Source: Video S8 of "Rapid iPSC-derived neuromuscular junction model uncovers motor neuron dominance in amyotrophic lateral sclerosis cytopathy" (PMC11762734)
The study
The authors make human neuromuscular junction (NMJ) cultures from cryopreserved motor neurons and skeletal myoblasts derived from iPSCs, and use them to model amyotrophic lateral sclerosis (ALS). Cells come from a SOD1 G85R patient line and its CRISPR/Cas9-corrected partner, SOD1 G85G (healthy control).

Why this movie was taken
It is the control of a functional test. Corrected SOD1 G85G motor neurons were seeded as small clumps onto a layer of SOD1 G85G skeletal myotubes and cocultured for 7 days (day 12 after myoblast thawing). One bright-field view with no fluorescent marker; grey-level changes report movement. The first part is before treatment; the part labelled "After CaCl2" follows addition of CaCl2 to the dish (25 mM final in the methods). The methods give 30 s of recording before and 30-60 s after; the movie prints no clock or scale bar, and its playback speed is not stated. No structures are marked in the frames.

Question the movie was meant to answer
Does the culture move before and after CaCl2, where, and with what timing?

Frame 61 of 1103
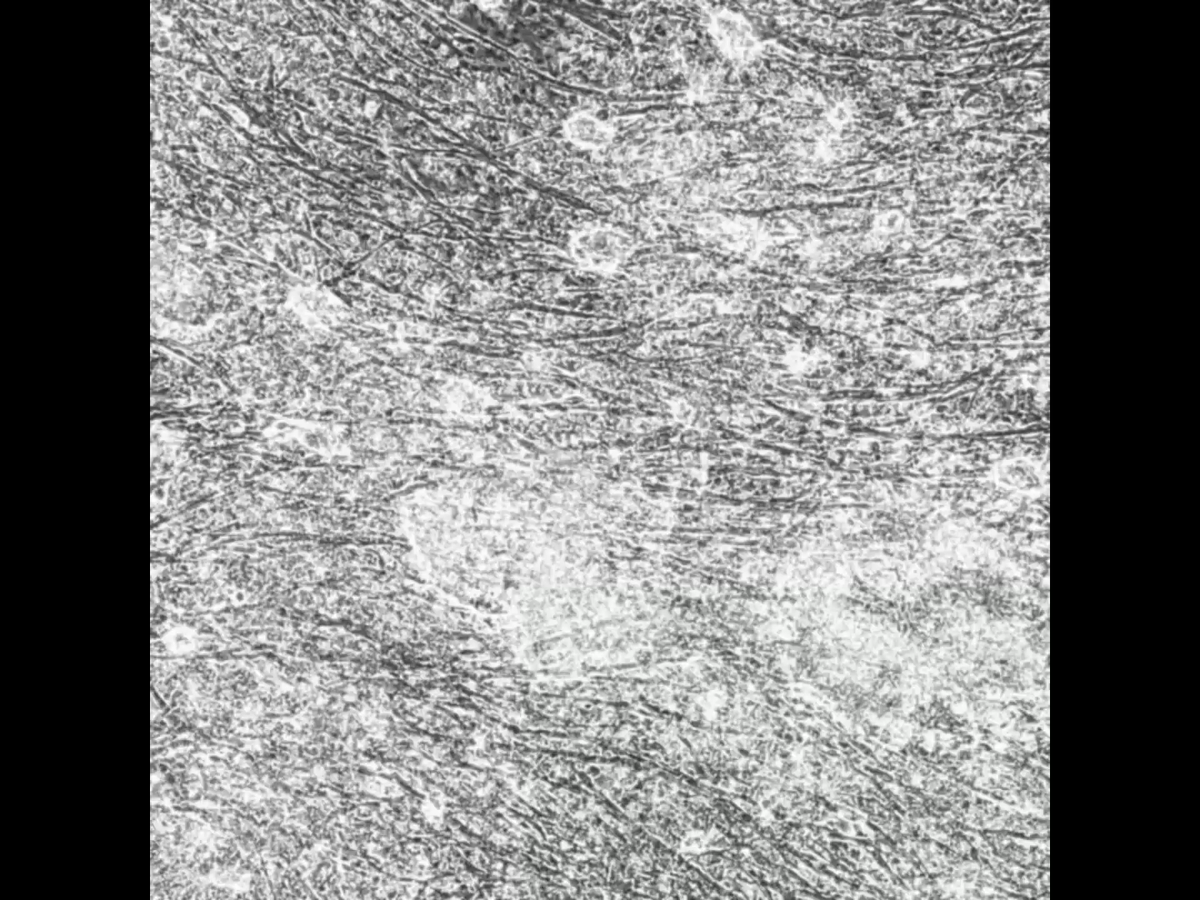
Skeletal myotubes, each a multinucleate fibre formed by fusion of myoblasts, make up the contractile layer here, and corrected SOD1 G85G motor neurons have been on it for a week. At a working NMJ, a motor axon's action potential opens presynaptic calcium channels, calcium triggers acetylcholine release, and nicotinic receptors depolarise the myotube. Its voltage sensors then open calcium stores, and the sarcomeres shorten. Adding CaCl2 steepens the calcium gradient into the terminals, so it should raise release per impulse and perhaps recruit more myotubes. It is not a purely synaptic stimulus, though: 25 mM calcium also acts on the muscle membrane directly, tends to stabilise excitable membranes, and adds osmotic load.

The culture is now untreated, dense and well aligned. Long, thin myotubes run in near-parallel bundles that curve from oblique to transverse across the field, so shortening should pull mainly along these local axes. Between them lies a granular carpet, probably unfused cells and neurites. The compact bright mounds may be motor neuron clumps, but without a marker they could be piled-up or rounded cells, and no synapse can be identified. One still cannot show whether the myotubes are resting or already twitching; the following pre-treatment frames must set that baseline.

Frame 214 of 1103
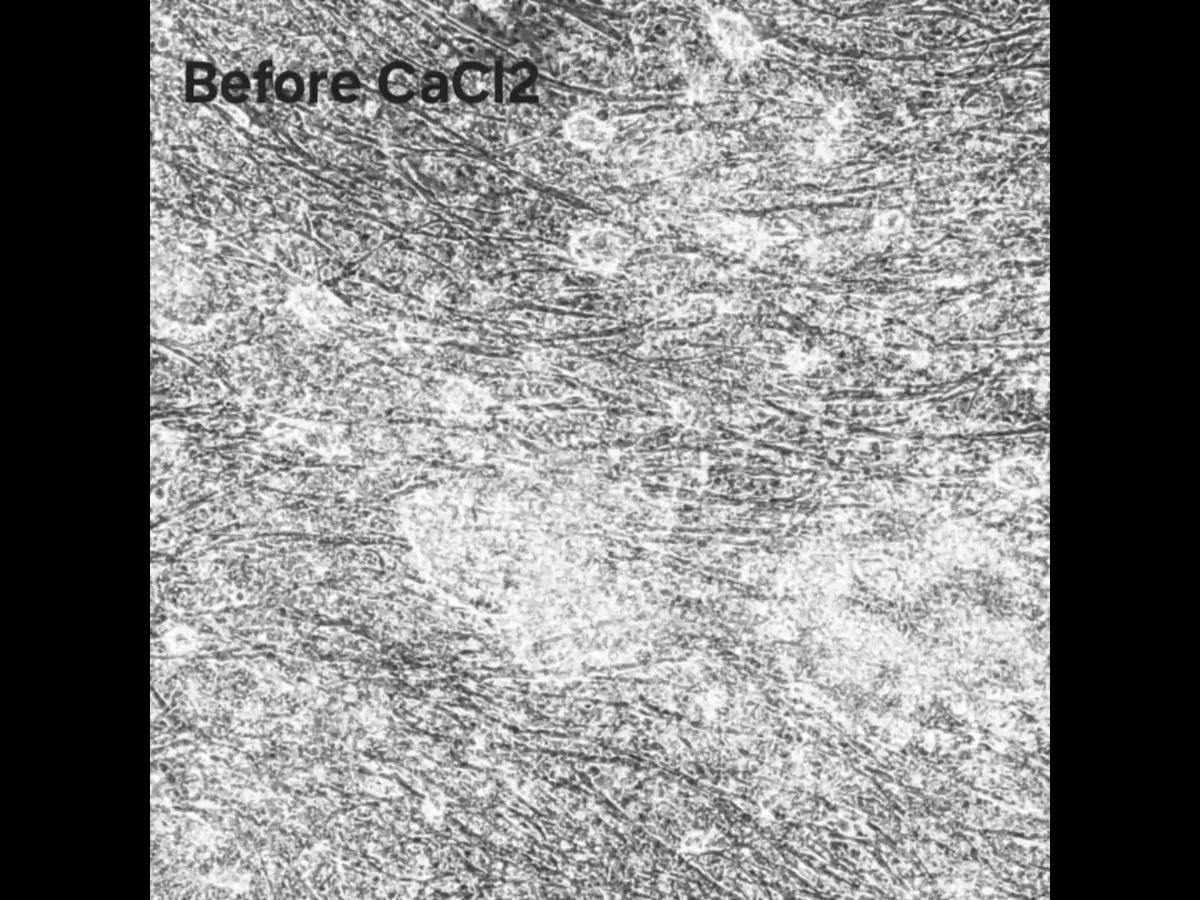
The myotubes hold their length over this untreated stretch, now labelled "Before CaCl2". The bundles, the bright mounds and the dark process running up from one mound keep their places, with no local pull along the fibre axes and no sustained contracture. No part of the layer shifts by as much as 0.1% of the field width, even from one second frame to the next, so twitches strong enough to move the layer are absent. Much weaker ones could still escape.

Quiet muscle does not mean absent synapses. The motor neurons may be firing rarely, or their terminals may release too little acetylcholine per impulse to bring the myotubes to threshold. Isolated spontaneous quanta would normally leave a fibre still. Immature contractile machinery or missing contacts would look the same. Because the mounds and bundles also show no drift, the layer gives a stable reference against which movement after CaCl2 can be judged.

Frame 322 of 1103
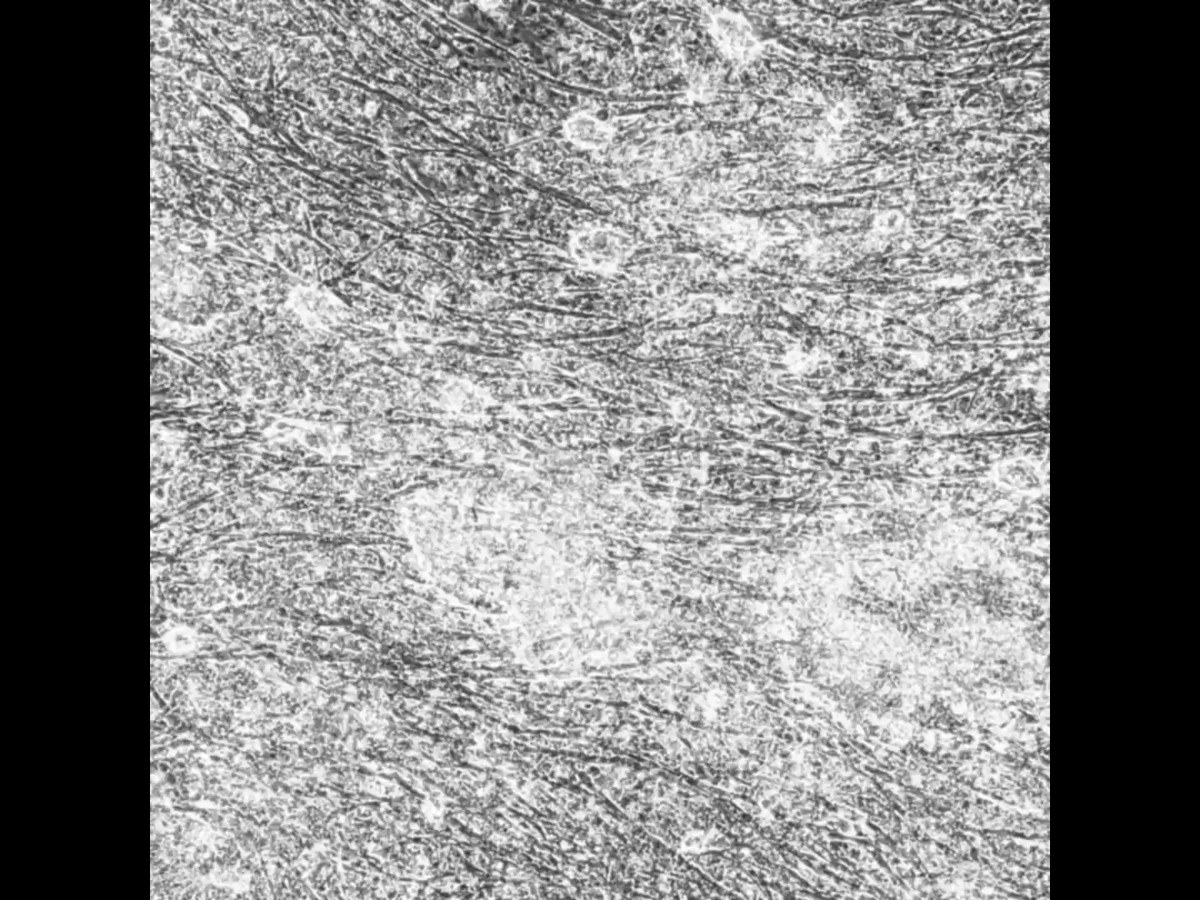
The myotubes remain at their resting length, with no visible contraction in this interval. The fibre bundles, the bright mounds and the fine processes beside them hold their positions throughout. The "Before CaCl2" label has gone, but no "After" label has replaced it and the field has not shifted, so this is probably still baseline.

The added stillness rules out large, frequent or sustained contractions. In a layer this dense, a strongly shortening myotube would be expected to drag its neighbours and the overlying clumps, and none is displaced, however briefly, at two-frame steps. Activity too weak to shift the layer remains possible. If the motor neurons are firing, their output is not producing visible muscle shortening here; whether the limit is firing, transmitter release, synaptic contact or muscle maturity cannot be told from still tissue.

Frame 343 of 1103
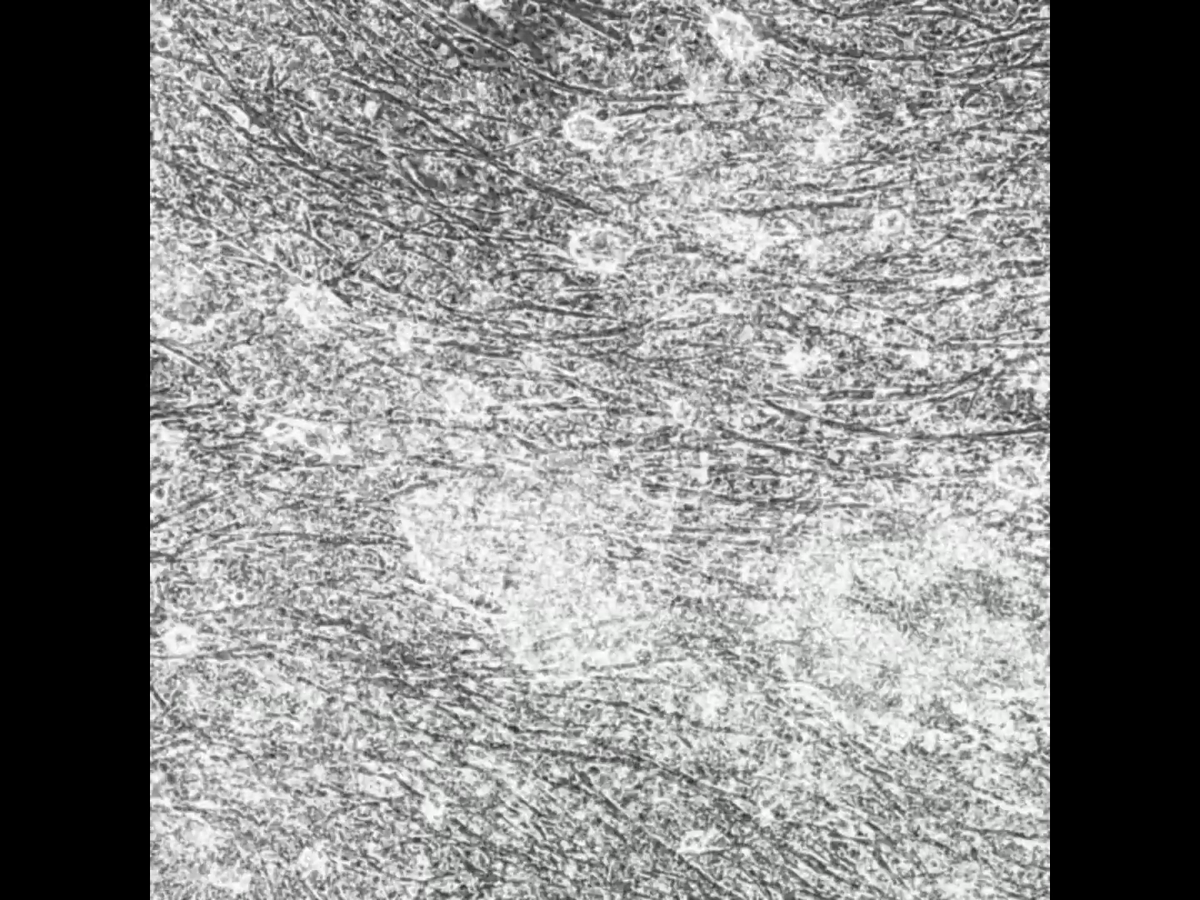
The myotubes still show no shortening: fibre bundles, mounds and the large pale patch end the interval in the places they held before, with no pull along the fibre axes. In between, a band of glare briefly hides the lower middle of the layer, and then the upper and lower margins brighten and recover. The cells seem to waver slightly under it and return at once, so this is light bent by a moving medium surface and not a contraction wave. It probably comes from handling, perhaps a pipette or a disturbed meniscus as CaCl2 goes in, although no label confirms the addition.

If calcium has just been added, quiet muscle is not yet a failed response. The ions must mix through the medium and diffuse between the cells before they reach terminals and myotubes, so some regions could meet the rise earlier than others. Even then, extra calcium boosts release mainly when a motor neuron fires. The layer also holds against any flow so far, so later local displacement would be harder to dismiss as loose tissue drifting.

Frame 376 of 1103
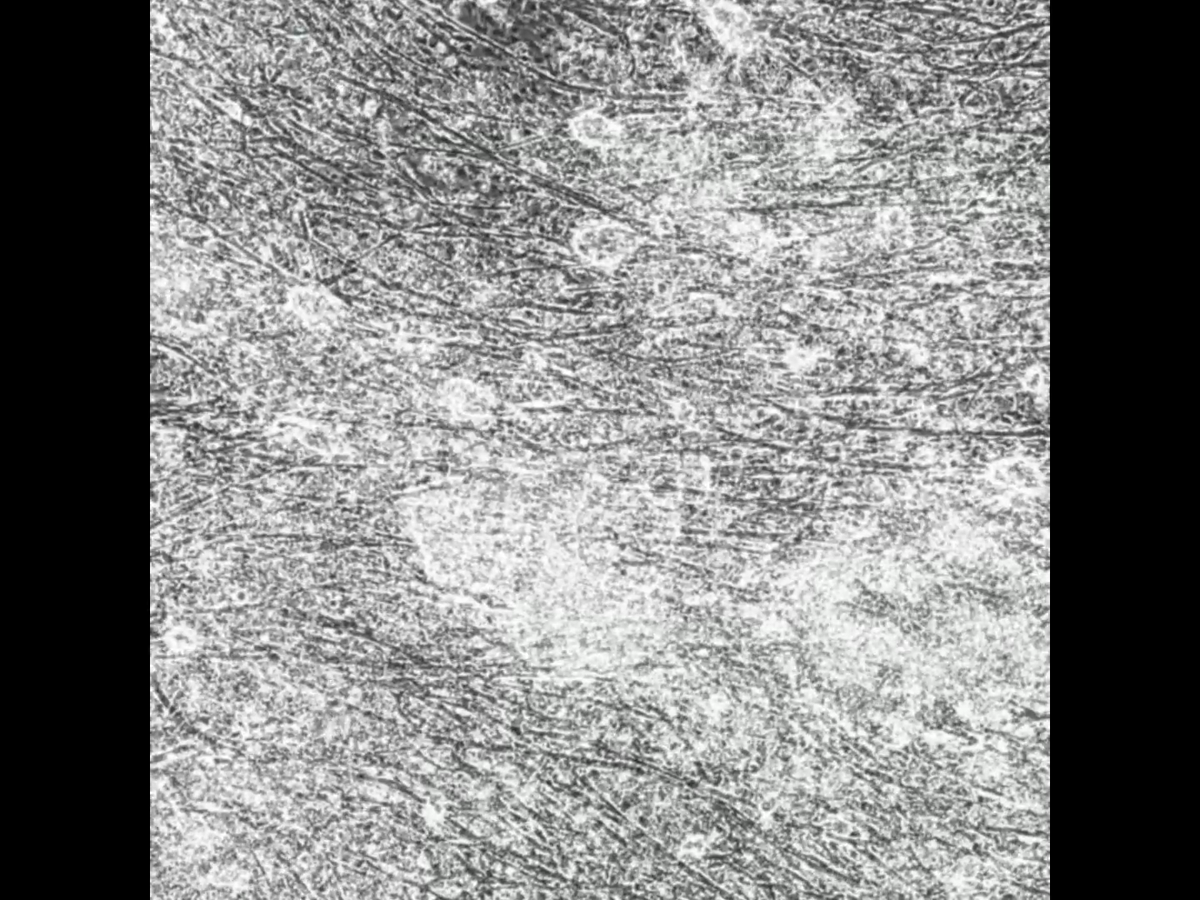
The muscle layer probably contracts here, in one pull that is then held. Fibres around the large pale patch and in the lower part begin to move at about frames 349-353, as a flash of glare crosses the layer. The upper half, with both ring-like mounds, follows at about 357-361, after the view has cleared. Fibres beside the pale patch are drawn across it while those near the far margin move the opposite way, one upper corner is drawn outward, and the lowest fibres are carried away from the centre. Most of the layer shifts by about 0.4% of the field width and the strongest parts by about 1%. The movement then slows almost to a stop by 371 and does not recoil.

Neighbouring regions moving in opposite directions fit fibres shortening between their attachments, and are hard to explain by a stage shift, a one-way current or the brief glare. A small focus change may add to it. The spread over about ten frames suggests that different fibre groups reached threshold in turn, or that early fibres tugged on later ones.

Pipetting has probably begun, so rising calcium or the jolt of the fluid could each have set it off. Synaptic drive and direct action on muscle look the same here.

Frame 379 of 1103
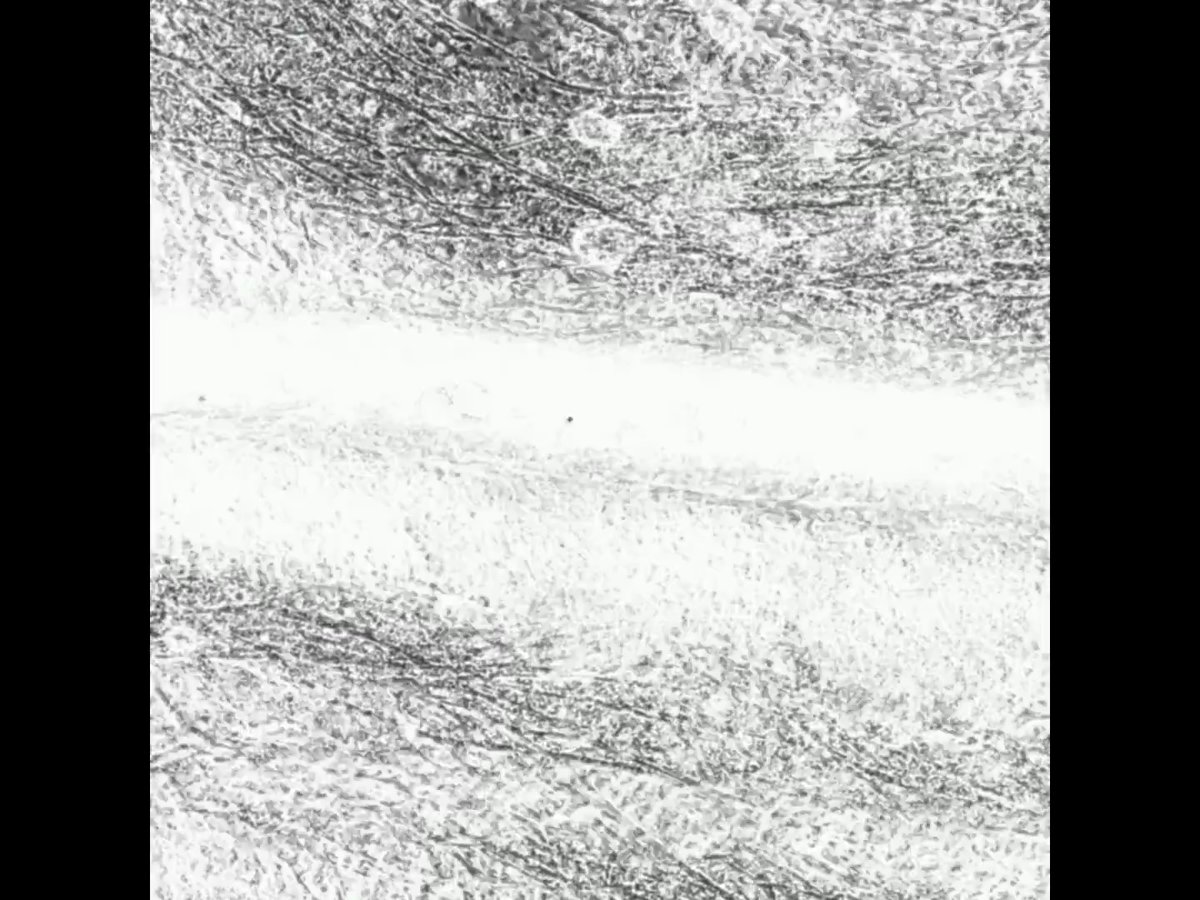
The myotubes and the cells on them stay put wherever they can still be seen, so this step shows no further contraction. The two ring-like mounds in the upper half, the oblique fibre bundle beside them and the fibres in the lower part keep the displaced positions they had just reached, apart from a slight optical wavering. A slanting bright band washes out the middle of the layer, hiding its cells without bending the fibres at its edges. It is probably light refocused by a rippling medium surface, so the disturbance is recurring and had not ended when the view cleared earlier.

The earlier pull does not relax here. If it is contraction it is being held, although three frames are too few to exclude slow relaxation. Contraction beneath the band cannot be judged.

If CaCl2 is entering, the surface ripple does not mark its arrival at the cells. Calcium must still cross the poorly stirred fluid over the layer, probably taking seconds, before it can change transmitter release or muscle excitability.

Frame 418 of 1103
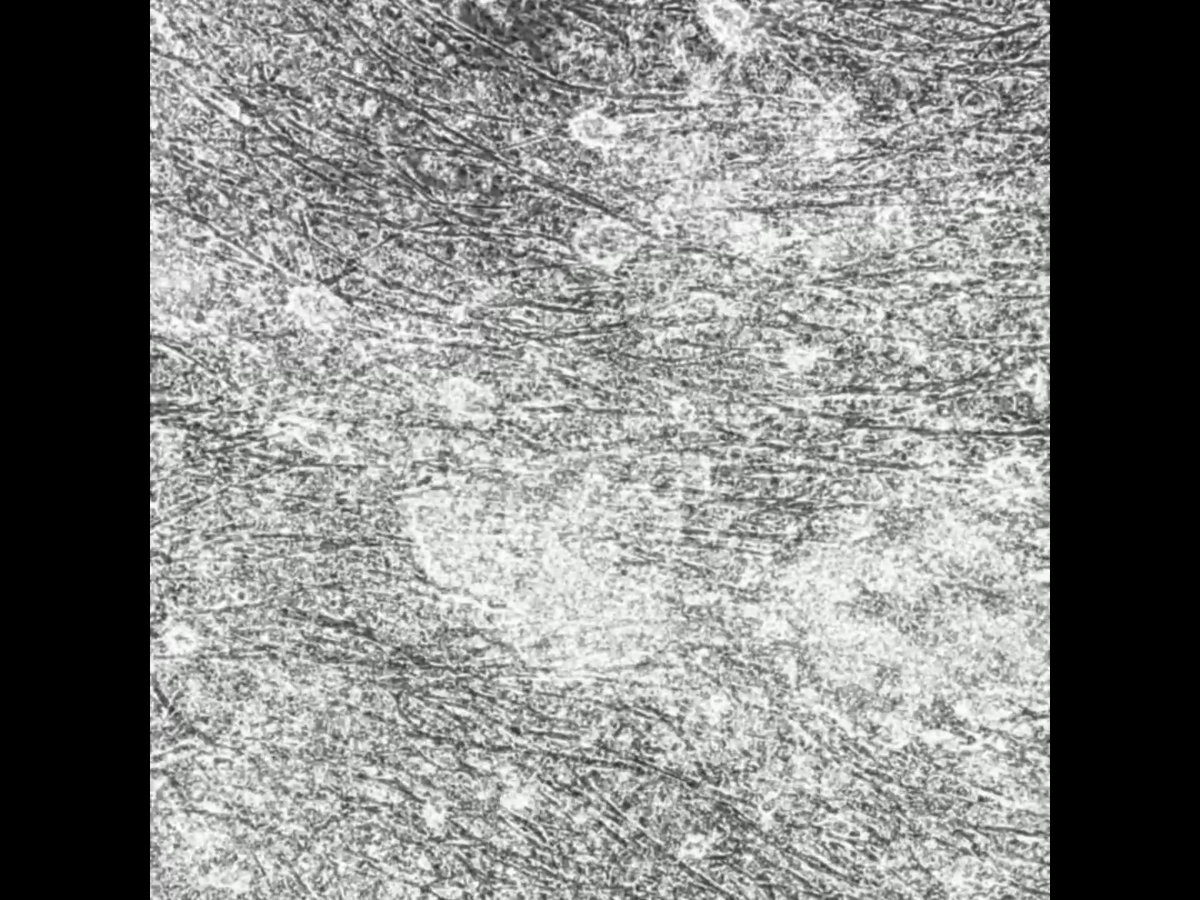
The muscle layer holds its pull and tightens slightly further, so it is not at rest. Glare crosses it several times early in the interval, and the view is then calm. The two ring-like mounds, the small ring-shaped cell among the lower fibres and the fibres at the far margin each move a little more in the direction they took before. Overall displacement peaks near frame 401. From about then, the transverse fibres beside the pale patch start to slacken while the upper half goes on tightening. The branched processes beside one mound stay attached and keep their angles, so the layer was not visibly torn.

A pull held for this long, strengthening in one region as it eases in another, fits active tension better than passive displacement by a jet of liquid, which should push once and stop. It could be a fused train of contractions driven by motor neurons, calcium loading of the myotubes themselves, or fibres stretched by the fluid and reacting to it. No rhythm is visible that would favour bursts of motor neuron firing. Continued pipetting may also be adding small pushes.

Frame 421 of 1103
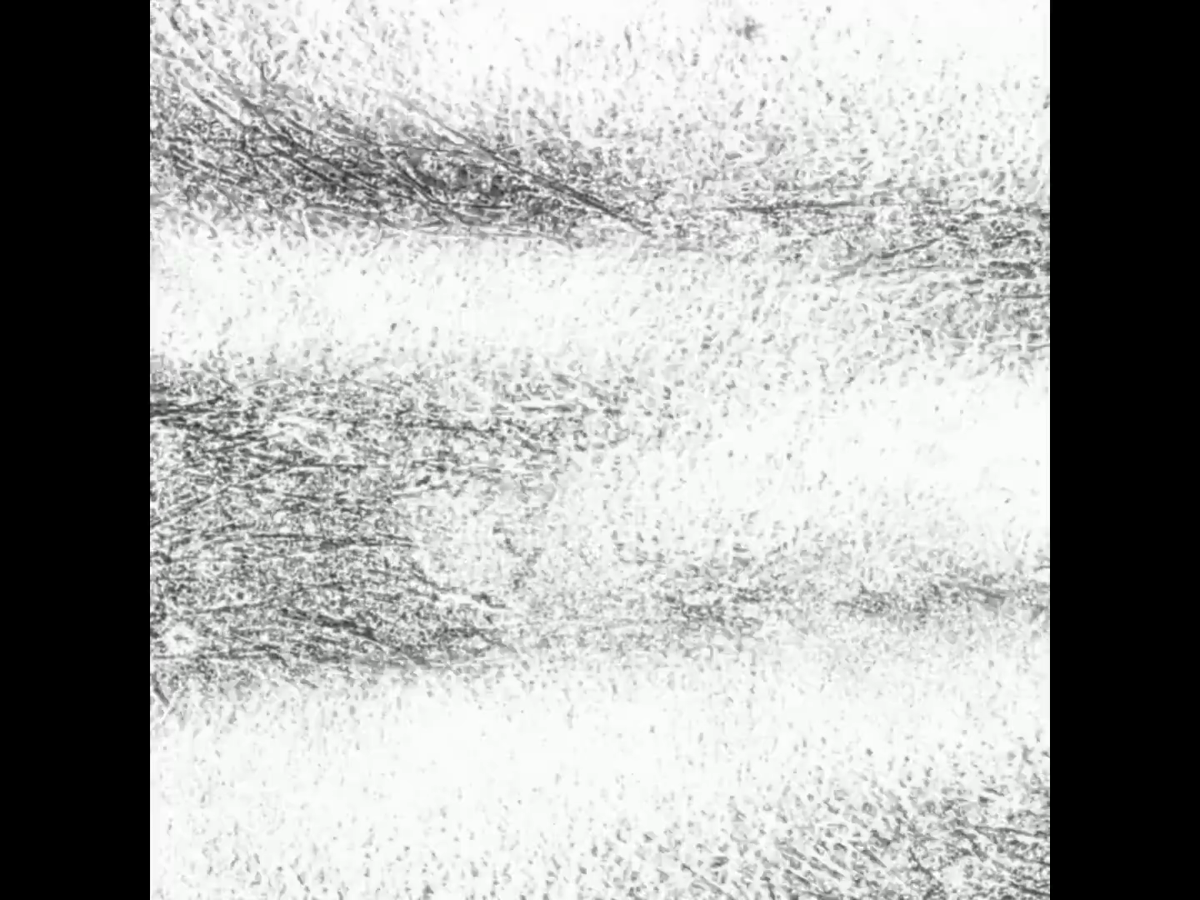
The myotubes and the cells on them keep their held positions wherever they can be seen, so another, stronger disturbance brings no visible new contraction. Broad bands of light hide much of the layer within a single frame and then barely change. The oblique fibre bundle, the fibres bordering the large pale patch and the small ring-shaped cell near them keep their positions, with no pull along their axes. Shortening fibres would move relative to their neighbours; light refocused by a disturbed medium surface would not need to move them. Both ring-like mounds in the upper half are now obscured, so movement there cannot be judged.

CaCl2 is probably being added or mixed in repeated pulses, which would give different parts of the culture different calcium histories. Until the view clears, motor neuron and muscle responses to calcium remain untested beneath the bands.

